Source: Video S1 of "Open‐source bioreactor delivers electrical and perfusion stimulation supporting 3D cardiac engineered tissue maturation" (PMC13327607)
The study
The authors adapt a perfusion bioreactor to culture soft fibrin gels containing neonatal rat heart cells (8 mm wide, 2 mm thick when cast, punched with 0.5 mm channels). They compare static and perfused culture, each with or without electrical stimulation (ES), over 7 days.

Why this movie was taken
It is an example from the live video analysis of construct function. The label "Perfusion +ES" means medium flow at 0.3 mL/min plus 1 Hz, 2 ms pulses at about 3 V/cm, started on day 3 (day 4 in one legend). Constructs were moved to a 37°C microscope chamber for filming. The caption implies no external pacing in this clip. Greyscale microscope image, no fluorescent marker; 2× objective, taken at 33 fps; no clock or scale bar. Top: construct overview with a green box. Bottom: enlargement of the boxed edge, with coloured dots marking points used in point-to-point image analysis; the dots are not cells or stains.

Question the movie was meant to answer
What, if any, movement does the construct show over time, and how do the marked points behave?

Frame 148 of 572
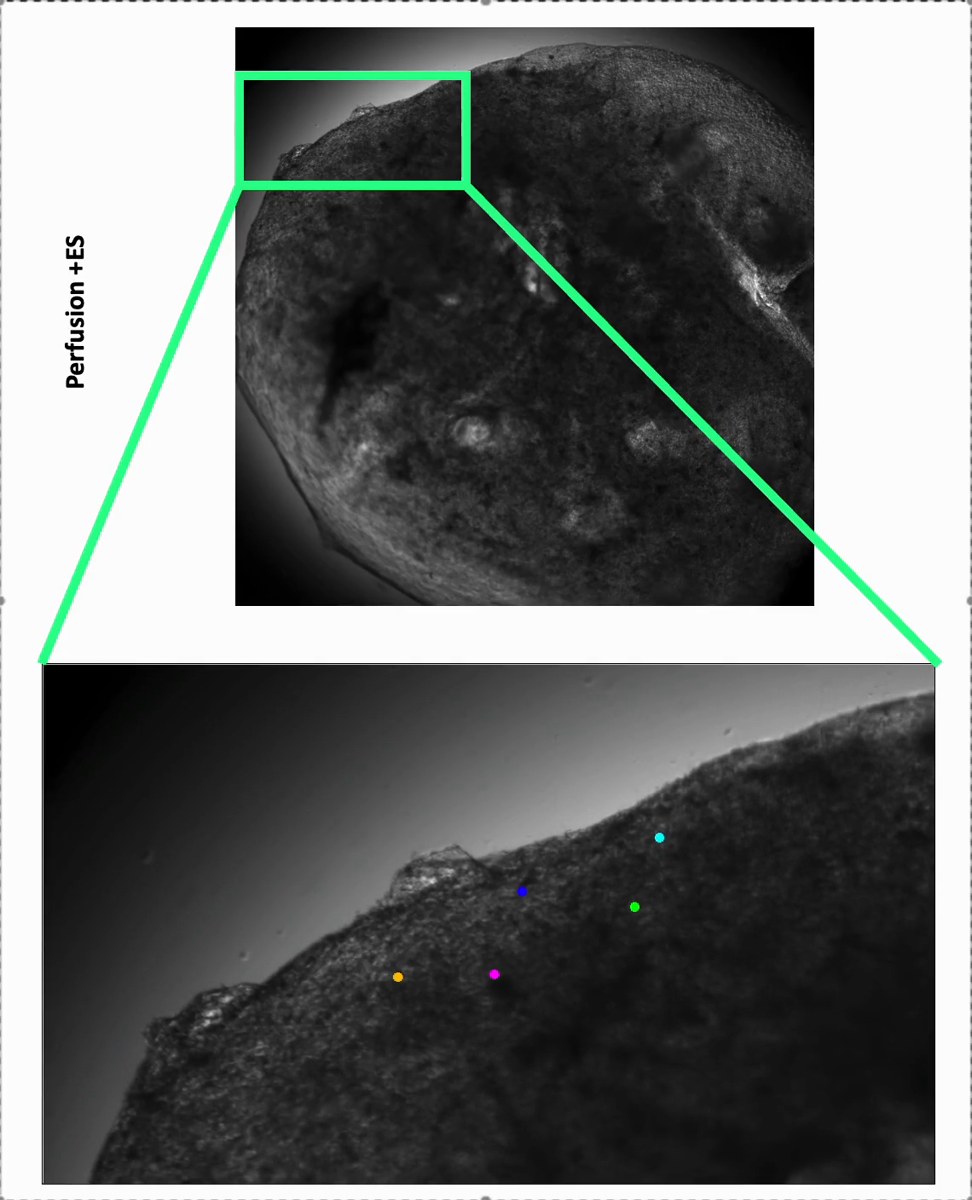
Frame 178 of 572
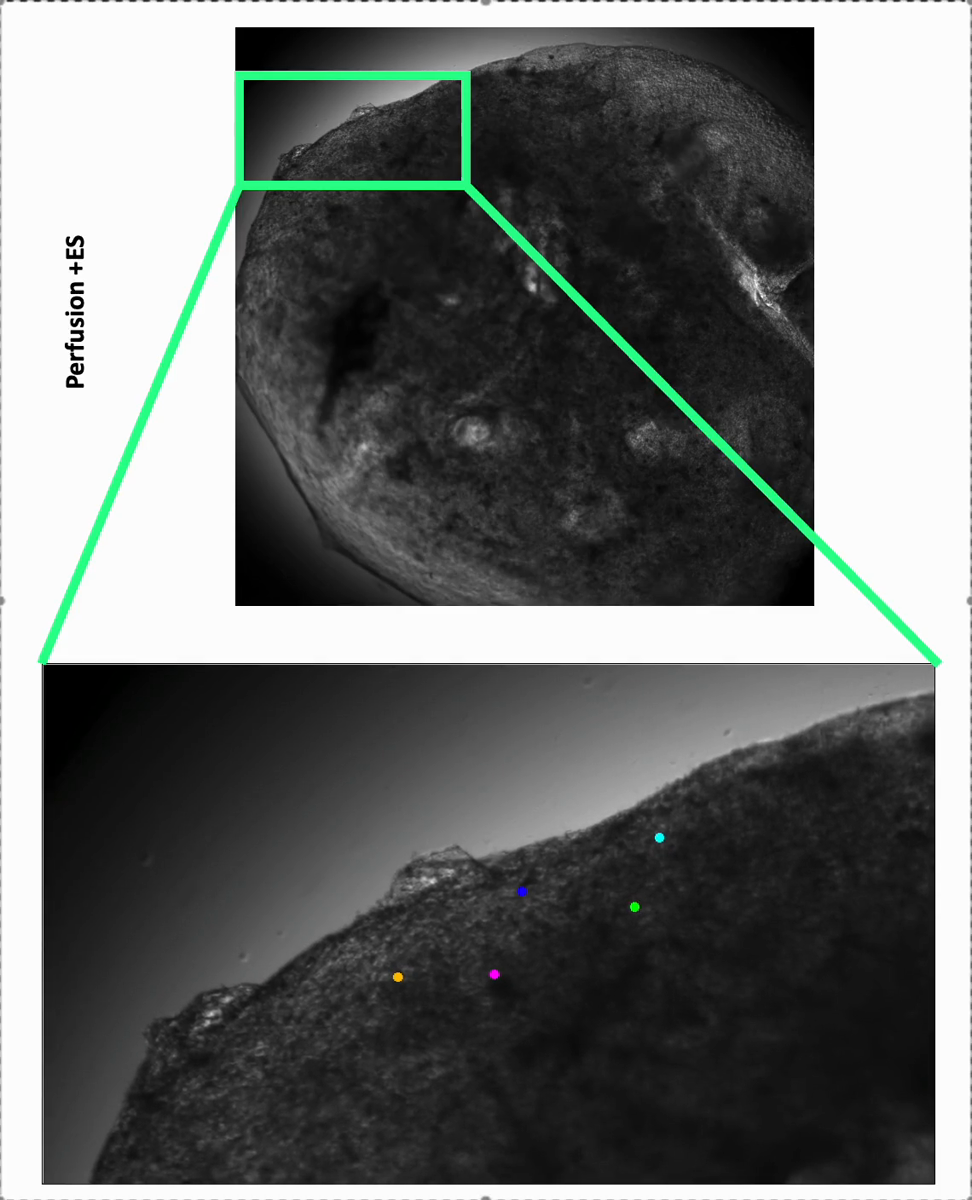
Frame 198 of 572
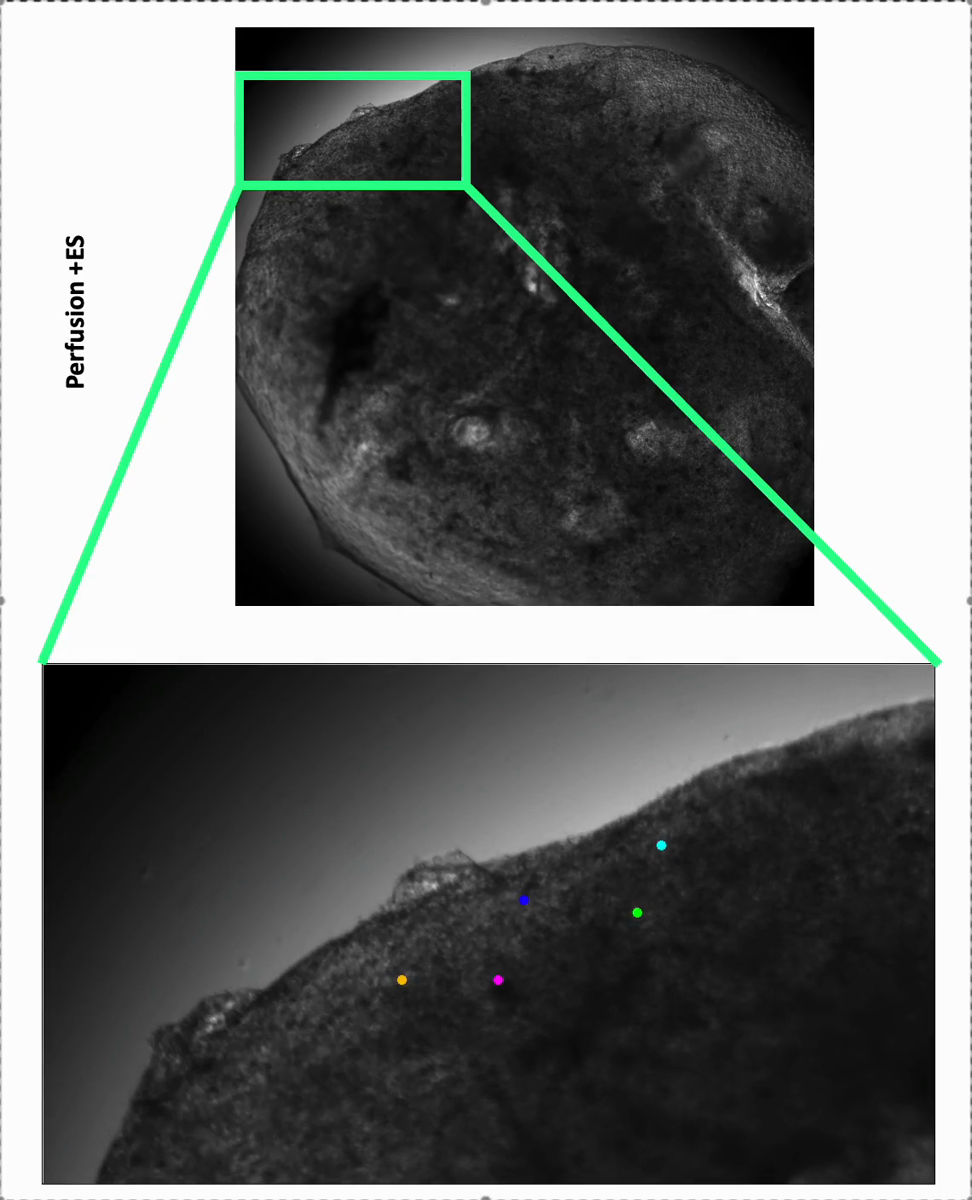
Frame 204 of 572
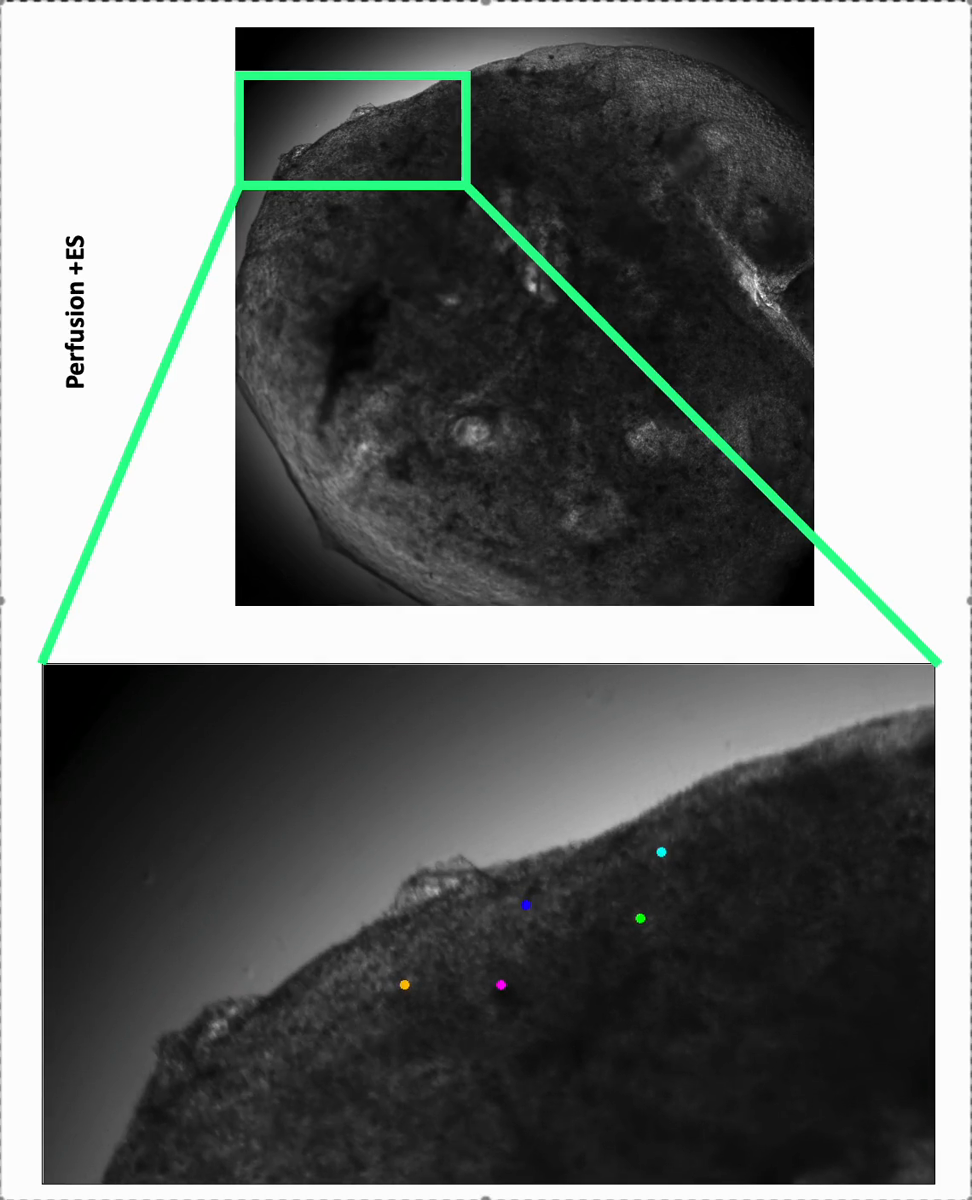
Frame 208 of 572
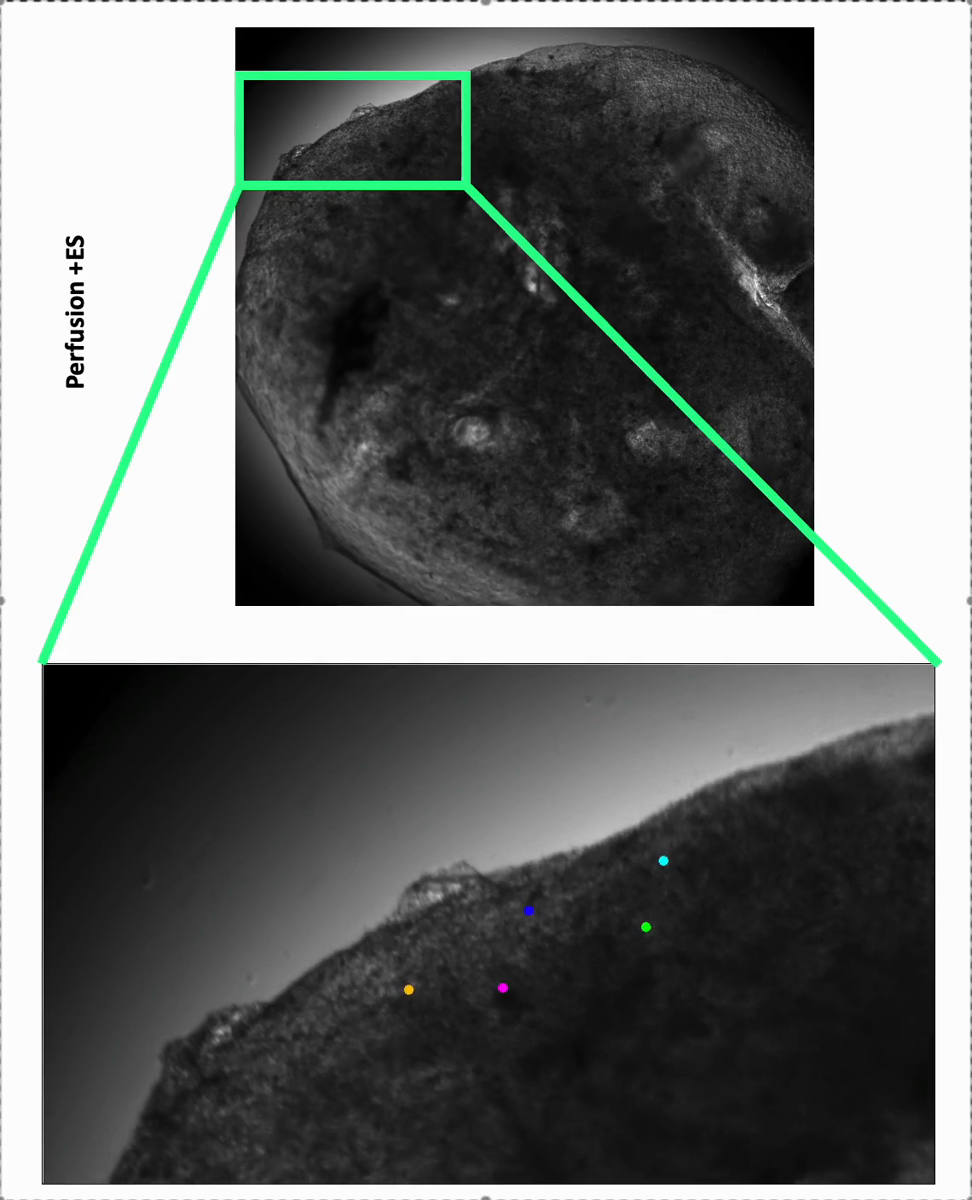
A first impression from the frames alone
The second apparent beat is the first twitch played backwards after a held picture. Seen: one picture is held from frame 81 to 147. Earlier pictures then return in reverse order (frames 198, 204, 208, 214 and 218 repeat those at about 50, 45, 40, 34 and 29), with the tissue, smear, points and free particles all back in their earlier places. Established: free particles do not retrace their paths in a continuing recording. Inference: the clip holds one independent contraction, so the apparent rhythm, the pause and the similarity of the beats are not physiological. The background does not mention this, and a viewer would read it as regular beating.

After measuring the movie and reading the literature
Second beat is the first played backwards
The example film of a beating heart-tissue construct shows one contraction played forwards, backwards, forwards and backwards, so its apparent rhythm cannot be read as regular beating, although other data in the same paper do show repeated beats.

The raw 33 fps recording is the decisive test and is not available, so what follows is from the published file alone.

A contracting construct is not symmetric in time: it goes in and comes out by different paths, and particles floating nearby drift on. Those properties show whether the later beats in Video S1 are beats.

Of four apparent beats, one is independent. The tissue moves about 22.6 pixels and returns, with a small rebound. From frame 148 the same pictures come back in reverse: 13 of 13 matched pairs agree within 0.2 pixel, whereas an ordinary forward beat leaves 2.0 pixels at best. Beats 3 and 4 mirror each other in the same way (0.06 against 2.0 pixels), and beat 3 repeats beat 1 to 0.05 pixel. The signed area of the tissue's path alternates: +24.0, -23.7, +24.1, -24.0. The rebound that follows beat 1 precedes beat 2. A free particle drifts 32 pixels net while the tissue almost returns to rest, then retraces its path to about one pixel.

The file is therefore one clip played forwards, backwards, forwards and backwards, turning near frames 126.5, 276.5 and 426.5. The gaps between peaks, about 180 and 120 frames, are set by the turning points.

Some measurements do not fit cleanly. Paired pictures are not byte-identical. Texture in the medium matches less well in mirrored pairs than in adjacent pictures. In pass 3 the particle was misplaced by over 12 pixels in 3 of 13 pictures and by 5 in another, where a stale compression ghost is visible at frame 331. The held picture, frames 81-147, is not symmetric about the turn. Heavy recompression is enough to explain these, but I have not proved it, and the hold may partly belong to the original clip.

The conclusion covers this one movie. Video S3 shows two beats in the same forward order 30 images apart, each followed by a hump. Automatic direction scores for S3 and S2 discriminate poorly. Figure 6d plots four Perfusion +ES beats, 4 of 4 with the hump after the peak. So repeated contraction is documented, though Figure 6d comes from paced testing. What S1 cannot support is rate, regularity or pauses in 'spontaneous' beating, its caption's word.

The paper's text, searched for loop and reversal words, does not mention it. The likeliest cause is an auto-reverse display setting; that is inference, and nothing implies intent or touches the measured displacements. Useful as a warning to anyone reusing the movie; no new biology.

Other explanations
1. A real, very similar second contraction (below 1%). For: S3 and Figure 6d show similar real beats about 30 images apart. Against: ordinary-order fit 2.0 px versus 0.08 and 0.06 px mirrored; loop direction alternates; particle undoes its drift.
2. Reciprocal flow carrying tissue and particle out and back (below 1%). For: slow viscous flow can be reversible. Against: the particle drifts 32 px net while tissue is within about 1.6 px of rest, then retraces in exact reverse order; dot steps and tissue texture repeat too.
3. Only the dots reused (rejected): tissue tracked away from dots shows the same mirror.
4. Compression freeze alone (rejected as full account): can explain stale patches and perhaps the hold, not ordered reversal.
5. The reversal entered the plotted data: not seen in the one S3 recording or the Perfusion +ES panel of Figure 6d, where 2 of 2 and 4 of 4 beats have the hump after the peak. Raw measurements for the other samples could not be tested.

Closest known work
PMC13327607 (opened): nearest; same experiment, repeated beats plotted in Figure 6d in the correct order. Different: does not mention that S1 is reversed and looped. That display fact is all that is left as new.
PMC3984432 (opened, passages): image correlation of single heart cells; relaxation longer than contraction in 5 of 5 cells in the part of the table shown. Same: a beat has a time direction. Different: no reused video.
PMC6895104 (opened, passages): image correlation of spontaneously beating tissue; concerns reference frames, not playback.
PMC13558592 (abstract only): detecting duplicated frames in general video. PMC7511828 (abstract only): direction and order of motion in heart-cell sheets. Searches in checks found no note on this movie.

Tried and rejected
Ordinary second beat at lags -4 to 4 pictures: best 2.02 px; same for beat 4 at lags -3 to -1: best 2.01 px. Medium fine texture: came out lower for mirrored pairs than for adjacent pictures, so it does not support the reading; compression probably dominates. Second-particle tracking near the upper right jumped to tissue, discarded. Continuous tracking of the main particle failed near frame 324; per-picture relocation placed it within 2.2 px in 9 of 13 pass-3 pictures and within 3.0 px in 13 of 13 pass-4 pictures. Whole-trace mirror rms 1.06 px was dominated by one-frame offsets at steps (median 0.05 px). Automatic direction scores for S3 (forward 10.59, reverse 10.99) barely discriminate, and S2 only weakly (36.8 forward, 41.4 mirror); S3's direction instead rests on the image-by-image order and the after-hump. My earlier statement that S3's near-duplicates are never mirrored was too strong and is withdrawn.

